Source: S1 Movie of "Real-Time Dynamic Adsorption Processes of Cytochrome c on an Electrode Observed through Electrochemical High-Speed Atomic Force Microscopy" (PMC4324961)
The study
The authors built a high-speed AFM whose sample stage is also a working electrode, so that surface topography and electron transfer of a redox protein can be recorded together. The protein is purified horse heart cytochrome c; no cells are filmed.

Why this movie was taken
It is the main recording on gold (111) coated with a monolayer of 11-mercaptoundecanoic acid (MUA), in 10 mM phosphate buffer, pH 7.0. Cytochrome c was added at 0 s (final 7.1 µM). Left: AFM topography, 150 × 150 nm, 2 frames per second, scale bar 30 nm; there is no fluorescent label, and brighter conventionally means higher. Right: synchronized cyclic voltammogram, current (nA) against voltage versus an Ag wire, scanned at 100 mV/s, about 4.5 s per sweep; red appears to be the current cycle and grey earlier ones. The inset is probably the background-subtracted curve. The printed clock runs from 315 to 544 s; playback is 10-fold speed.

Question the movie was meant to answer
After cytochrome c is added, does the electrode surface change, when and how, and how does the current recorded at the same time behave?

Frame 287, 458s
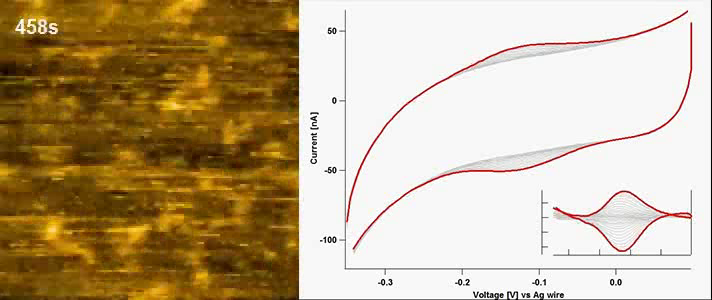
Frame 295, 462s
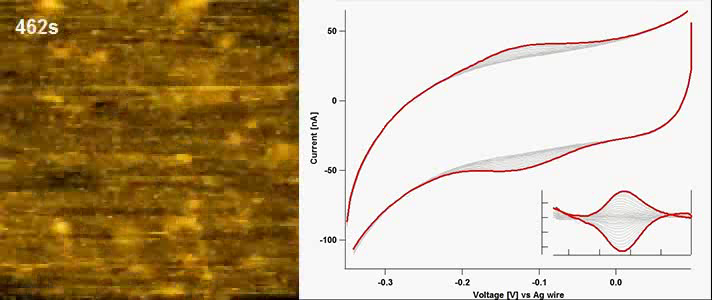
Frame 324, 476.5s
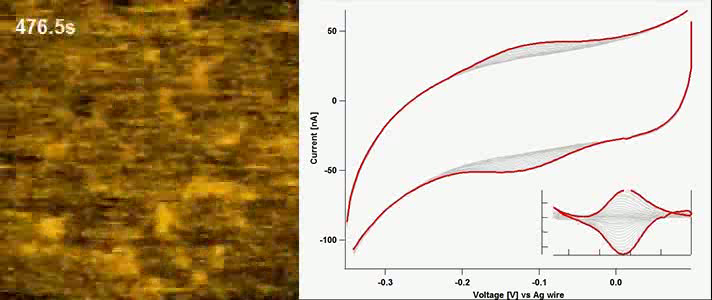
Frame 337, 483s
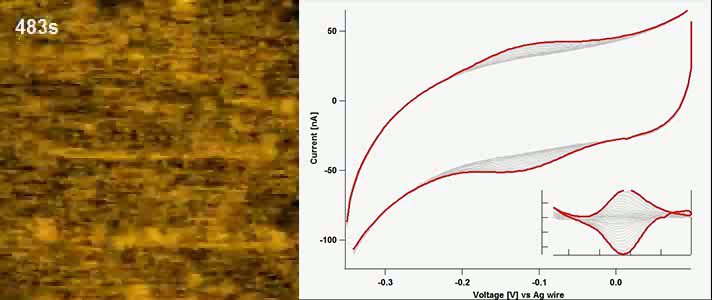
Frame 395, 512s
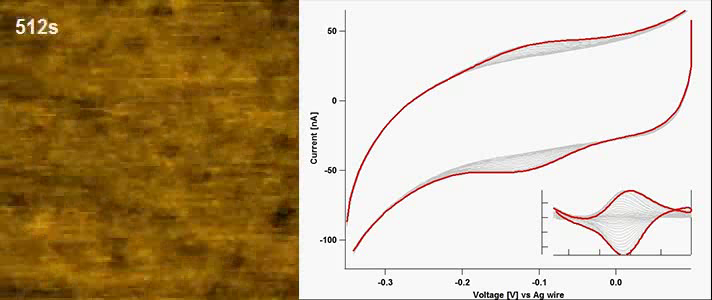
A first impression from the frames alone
Small final gain in current accompanies a rapid change from rough, restless patches to an even surface. Seen: the surface is at its roughest at 476.5 s, successive images resemble each other least at 480-482 s, and by 485-491.5 s the patches have given way to a fine, even texture with isolated gaps. The reduction hump gains only a few percent over this time. Inference: the last molecules may push a mobile, crowded population into a dense, slower layer, a jamming-like or two-dimensional condensation step instead of steady filling of separate sites. A tip change could also flatten the image.

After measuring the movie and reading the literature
Crowding protein layer turns smooth and steady
In one recording, as cytochrome c fills a coated gold electrode, the image is roughest and most changeable when the current is already about 94% of its final value, and within about ten seconds it becomes smoother and steadier, with the relief of the bare coating showing through again in blurred form.

Cytochrome c is settling on a carboxyl-coated electrode while a fast AFM images a 150 nm square and a voltammogram counts hemes able to exchange electrons. This is one event in one run. The tests that would settle its cause, a fresh tip, the feedback signal, absolute height and molecular mobility, cannot be run on these files.

The observation itself holds. Roughness is highest over 465-477 s. Successive images then agree least, about 0.43-0.46 at 477.5-486 s, and recover to 0.64-0.67. The reduction hump meanwhile gains about 5%, although the oxidation side does not rise. Fig 3A of the paper places the roughness peak near 94% of final charge. The core is therefore already plotted; the text interprets the peak as roughly half-filled sites.

That reading fits the charge poorly. The authors' simulation of immobile random filling peaks at half coverage, whereas measured roughness has hardly risen when half the charge is present. Either the imaged square lags the electrode, or most electroactive molecules move too fast to be seen. The paper invokes fast molecules for the early lag; extending that to near-saturation is my inference. Annexin-V gives the closest precedent, streaks of fast molecules followed by a stable lattice.

The new surface carries the old one: pits and streaks recorded before protein was visible return at r = 0.82, or 0.89 after a 3 nm blur of the bare image. A film one protein thick would do this, and so would a duller tip. No single step dominates the switch, but patches lose contrast nearly together at 477-480 s, so a tip or feedback contribution remains open.

Some formerly raised patches become dips. The pooled test was striking, yet patch by patch only 2 of 9 larger patches are individually secure. I therefore keep this as a lead, not a property of the layer.

Salt desorption in S4 passes through similar states in reverse, without a sharp switch or negative skew, and its full film was less steady than its sparse one, which counts against a simple rule that a full layer is steady. Bare gold lacks the hump and a clear redox peak pair.

I conclude that the switch is real and best explained by a mobile layer becoming nearly full, about 55%, with a tip effect next at about 22%. Jamming or condensation in the strict sense is neither supported nor excluded. What remains new is the timing of the restless stage, the mismatch between charge and roughness, and the returning relief.

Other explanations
(1) Tip blunting, contamination or feedback change as main cause, about 22%. For: blurred SAM relief; all patches lose contrast together at 477-480 s; row-to-row noise peaks at the switch. Against: change takes about 10 s, and the strip-by-strip test found no dominant step in the switch (largest fall there -1.94 at 484.7 s, against -2.53 at 468 s); dilating the bare image does not improve the match (0.83 -> 0.78); two large patches become dips, which smoothing alone does not give; timing at the charge plateau. Feedback signals are not published, so it is not excluded.
(2) True jamming or 2D condensation, about 12%. For: roughly 10 s transition. Against: no decisive evidence either way; coexistence fronts were not tested, one concentration only.
(3) Tip sweeps mobile protein aside and images the bare SAM, about 5%. For: r 0.82 with bare surface. Against: relief is blurred and a pre-existing bright spot falls below its starting height (56 -> about 34 grey levels); a blunter tip would also do that.
(4) Immobile random filling at half coverage with the imaged square lagging the electrode (the paper's reading plus a lag), about 5%. Against: R_RMS far below that expected for 3 nm molecules. Local coverage cannot be measured.
(5) Display artefact, under 1%: mean grey constant near 73, and movie roughness follows the paper's nm values.

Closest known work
Nearest: PMC4324961 (opened, source) has the same roughness and charge curves and the idea of unimaged mobile molecules. PMC6255864 (opened, passages): annexin-V on a lipid bilayer moves too fast for HS-AFM imaging, gives streaks, slows with crowding, then forms a stable 2D crystal; same invisible-mobile to stable-film sequence, but on a bilayer, with a known lattice, direct microsecond mobility data and no current. PMC6957514 (opened, passages): five stages of annexin-V assembly with unseen fast movers; same kind, no electrode. PMC7496922 (abstract only): HS-AFM scanning can disrupt streptavidin-biotin binding; bears on the tip rival.
Left as new: the timing of the correlation minimum, the mismatch between charge and roughness, and the blurred return of the bare relief. Searches for jamming, condensation or lateral mobility of cytochrome c on carboxyl SAMs found no direct match in the openly licensed papers.

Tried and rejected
General patch-to-hole inversion: the pooled test looked strong (-6.6 against 0 +/- 1.2, 0 of 1184 overlapping shifts), but it weights by area, and patch by patch only 2 of 9 (>=80 px) or 3 of 14 (>=40 px) pass p<0.05; 7 of 14 end both dark and lower than the bare surface, and several small ones lie on old pits. Other thresholds give 2-3 of 8-9 at >=80 px, or 3 of 14 for the lowest threshold. In reverse, 4 of 7 dark spots lie at least 72% on former patches, 3 do not. The whole-image correlation was -0.25, 0.3% of null shifts as low, -0.10 to -0.27 over 4 px misalignments and -0.23 to -0.39 over other windows. It first came out +0.10 with a chained alignment that was off by 8-13 px; the corrected alignment uses the SAM replica, so it is not independent of it.
Single-step test for a tip jump found none dominating. First S2/S4 metrics included axes and were replaced. Inset charge estimate failed through clipping. Patches flipping at separate times was not secure. Feedback error, fresh-tip repeat and mobility could not be tested.

